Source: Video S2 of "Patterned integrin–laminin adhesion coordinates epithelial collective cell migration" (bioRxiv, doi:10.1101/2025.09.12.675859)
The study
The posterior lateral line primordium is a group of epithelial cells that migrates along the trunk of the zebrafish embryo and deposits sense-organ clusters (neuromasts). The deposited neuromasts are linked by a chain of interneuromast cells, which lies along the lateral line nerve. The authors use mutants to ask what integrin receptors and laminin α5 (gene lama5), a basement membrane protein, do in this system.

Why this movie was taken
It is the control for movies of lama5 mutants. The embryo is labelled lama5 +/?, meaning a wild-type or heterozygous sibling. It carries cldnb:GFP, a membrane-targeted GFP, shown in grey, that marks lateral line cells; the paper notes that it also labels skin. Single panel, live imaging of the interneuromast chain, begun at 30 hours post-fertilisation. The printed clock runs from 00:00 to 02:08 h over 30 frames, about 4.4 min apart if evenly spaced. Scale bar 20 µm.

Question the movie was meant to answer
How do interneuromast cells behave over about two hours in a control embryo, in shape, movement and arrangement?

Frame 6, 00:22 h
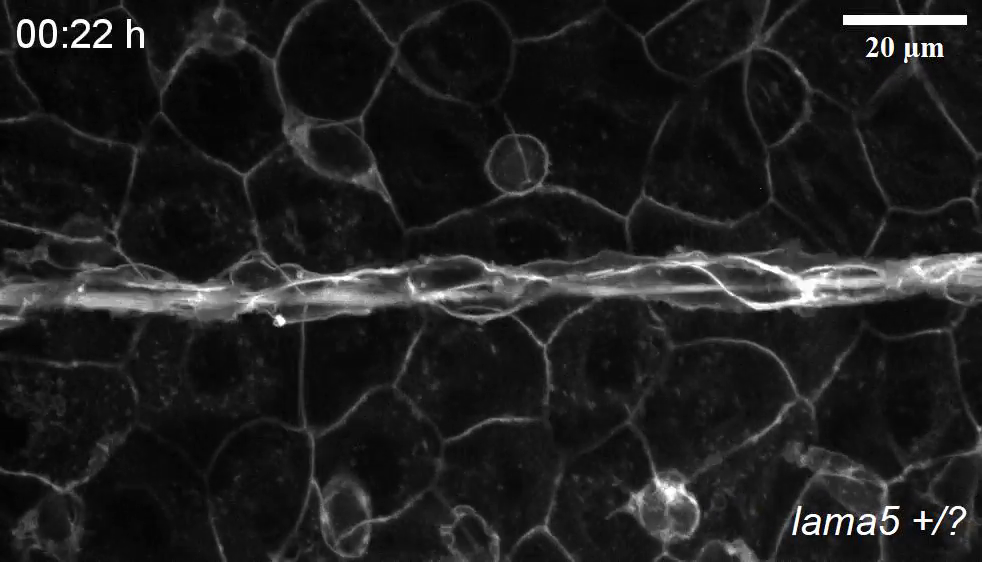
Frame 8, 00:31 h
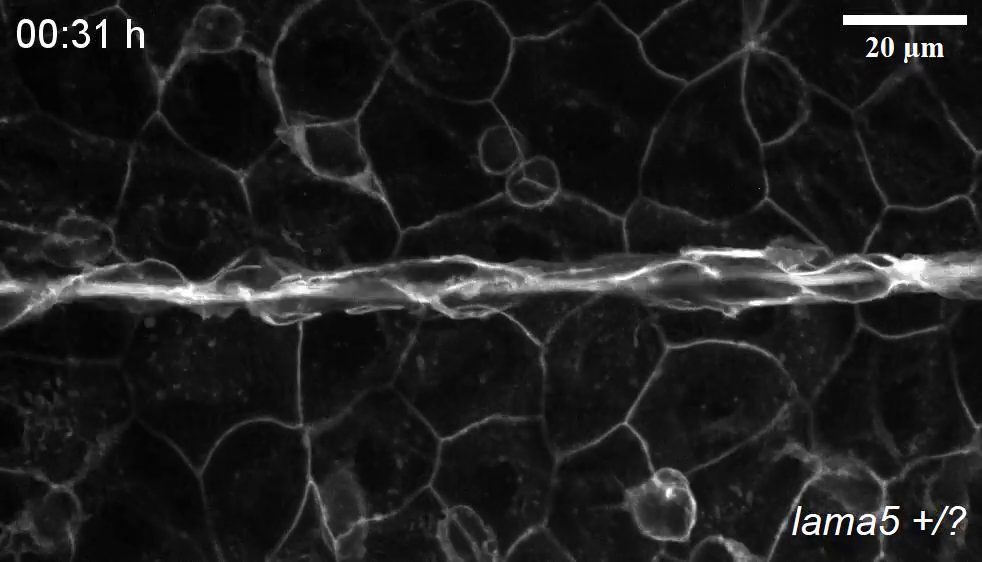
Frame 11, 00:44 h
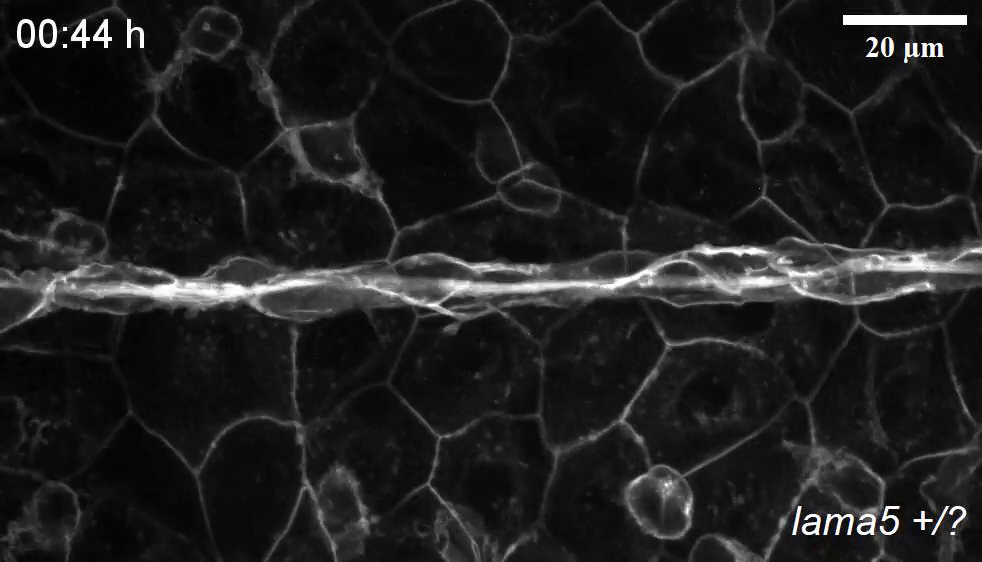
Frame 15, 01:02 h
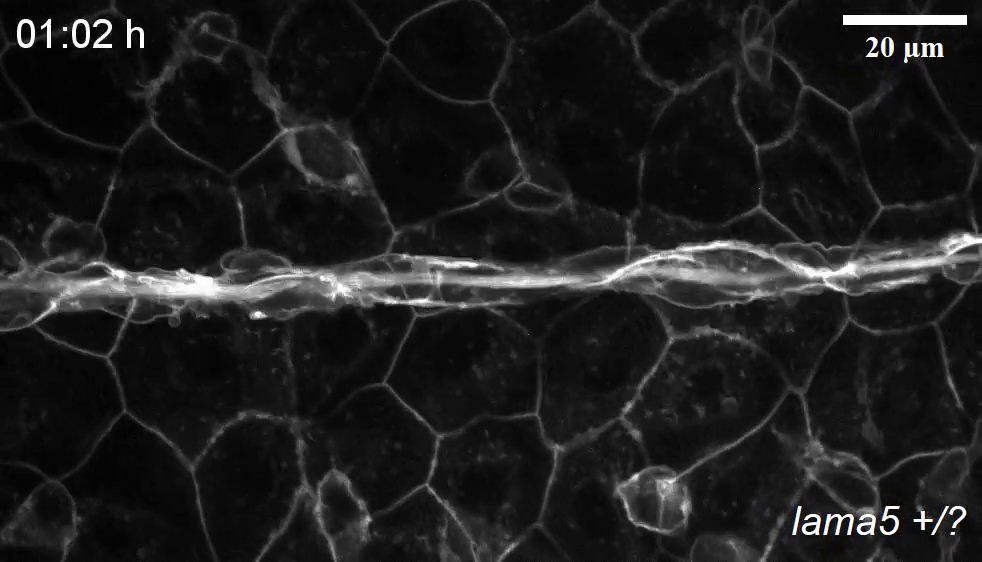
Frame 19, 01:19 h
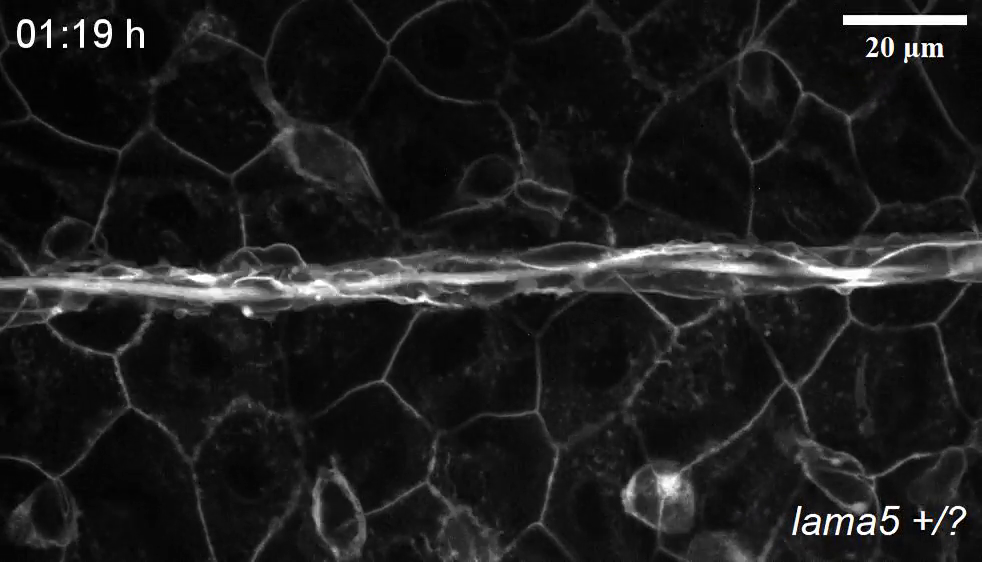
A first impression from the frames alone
A presumed newborn surface skin cell seems to lose apical area until almost nothing is left. Seen: two border points meet by 00:13 and cut off an oval outline of about 11 by 16 µm, beside a vertex where several junctions converge. At the same place a narrower oval is seen around 00:57-01:19, then a loop of roughly 5 µm by 01:24-01:37. Inference: one product of an unequal division may be leaving the surface by delamination or extrusion. Alternatively the closing borders were never a cleavage but the start of neighbours closing over a shrinking cell. The notes stop following this cell after 00:22. Identity across frames is likely but not proven.

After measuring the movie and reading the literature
Newborn skin cell grows; another outline shrinks
The one small skin cell that seemed to vanish from the surface is present to the last frame and grows by about two thirds; the shrinking loop is a second outline that overlaps it and then pulls back.

The question was whether one small flat skin cell, apparently just born, loses its surface area until almost nothing remains. It does not. The first reader linked two outlines that lie at the same place. Everything below rests on one cell and one loop in one movie, without nuclei or depth, so causes and identities are inferred.

The opening is as described. Over frames 1-3 two indentations approach each other across one large surface cell and meet by frame 4, cutting off an oval beside a vertex where several borders converge. Both halves contain bright dots and short streaks. Published imaging of this cell layer at 30 hpf shows surface ridges breaking down before division and returning as dots while the furrow forms, so I read this as the end of an ordinary division.

The oval can be followed in 27 of 27 frames. Its area is flat at 117-120 µm² to frame 12, then rises to 150 at frame 20, 172 at frame 23 and 195 at frame 30; width grows from 10.3 to 15.6 µm. There are dips of 1-3 µm² between frames but no sustained fall. The outline is ragged at frames 10-12 and 15-22, yet the clean early and late frames alone show the increase. Five distances between nearby vertices changed by +1% to -10% over the same time, so zoom or general stretching is not the reason. I could not measure neighbours' areas: automatic segmentation fragmented them. A daughter spreading after division is the simple explanation, not a tested one.

The late loop is something else. A lens-shaped outline appears above the vertex at frames 10-14, lies across it at frames 15-18, reaches about 7 µm into the oval's area at frames 19-20 and withdraws by frame 23. In all eight frames 15-22 it is seen together with the complete oval border. It is probably a small cell, or a protrusion, at another depth. Small rounded GFP-positive outlines overlapping surface borders are common in the two lama5 mutant movies. Skin-derived ionocyte progenitors are reported to move in this reporter line at later stages, but identity here is unproven.

So the cut-off oval and the shrinking loop are real; the loss of area is not, and the reader's own refutation test is met. The paper uses the movie only for the interneuromast chain; its text, Figures 5, 6 and S4 do not treat surface-cell division or extrusion. What remains is a known kind of division and one passing outline of unknown origin.

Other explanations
1. Delamination or extrusion of the newborn cell (first reader). For: a loop shrinks here in frames 20-23. Against: the oval encloses it and is larger afterwards. Probability 0.01.

2. Neighbours closing over a shrinking cell, with no cleavage. For: borders converge, no nuclei visible. Against: the enclosed cell expands; frame 1 shows one continuous cell. Probability 0.03.

3. Junction rearrangement rather than cytokinesis at frames 1-4. For: a multi-junction vertex forms. Against: one continuous cell area is split in two. Probability 0.1.

4. Apparent growth from zoom, tissue stretch or focus. For: no z-stack. Against: 5 nearby vertex distances changed by +1% to -10%, and the border stays sharp. Probability 0.04 (focus or tilt only).

5. The loop is a bleb or membrane sheet from the sister or a neighbour at the new vertex. For: it sits on the vertex. Against: a closed lens-shaped outline on both sides of the vertex at frames 15-16 and a filled body above it from frame 23. Probability 0.2.

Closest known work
Nearest: PMC4309568 (opened by passage), live imaging of zebrafish superficial epithelial cells in cytokinesis at 30 hpf; microridges become puncta, disappear, then reappear as dots during furrowing. Same stage and layer; differs in using an actin label, and the passages read do not give daughter area over two hours. What is left as new: only one area curve of one daughter, and one unidentified overlapping outline; neither is a finding.

PMC8034978 (opened by passage): surface-layer cytokinesis in the gastrula, daughters linked about 26 min; also counts basal cell extrusions. Earlier stage.

PMC11528218 (opened by passage): skin-derived ionocyte progenitors invade neuromasts in cldnb:lynEGFP larvae at 3 dpf. A lead for the loop only; stage and identity differ.

PMC10958491 (abstract opening only): superficial skin cell division without DNA replication in larvae; not testable here.

PMC6224566 (abstract opening only): Src-transformed cells extrude at mitosis; no extrusion occurs here.

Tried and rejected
First watershed leaked at frames 1-3 (cell still open), 12, 23, 24, 29. Dynamic-programming contour stuck on the moving left border; both its directions dropped (backward run gave 473 to 561, forward 337 to 444 uncalibrated units, both rising overall). Second watershed failed at 12 and 24; fixed in a check. Wrong scale from lettering corrected in a check. Automatic neighbour areas unusable: cells split into fragments. Vertex distances used instead. Positive control: the loop's withdrawal is detected by eye and by the column profile.

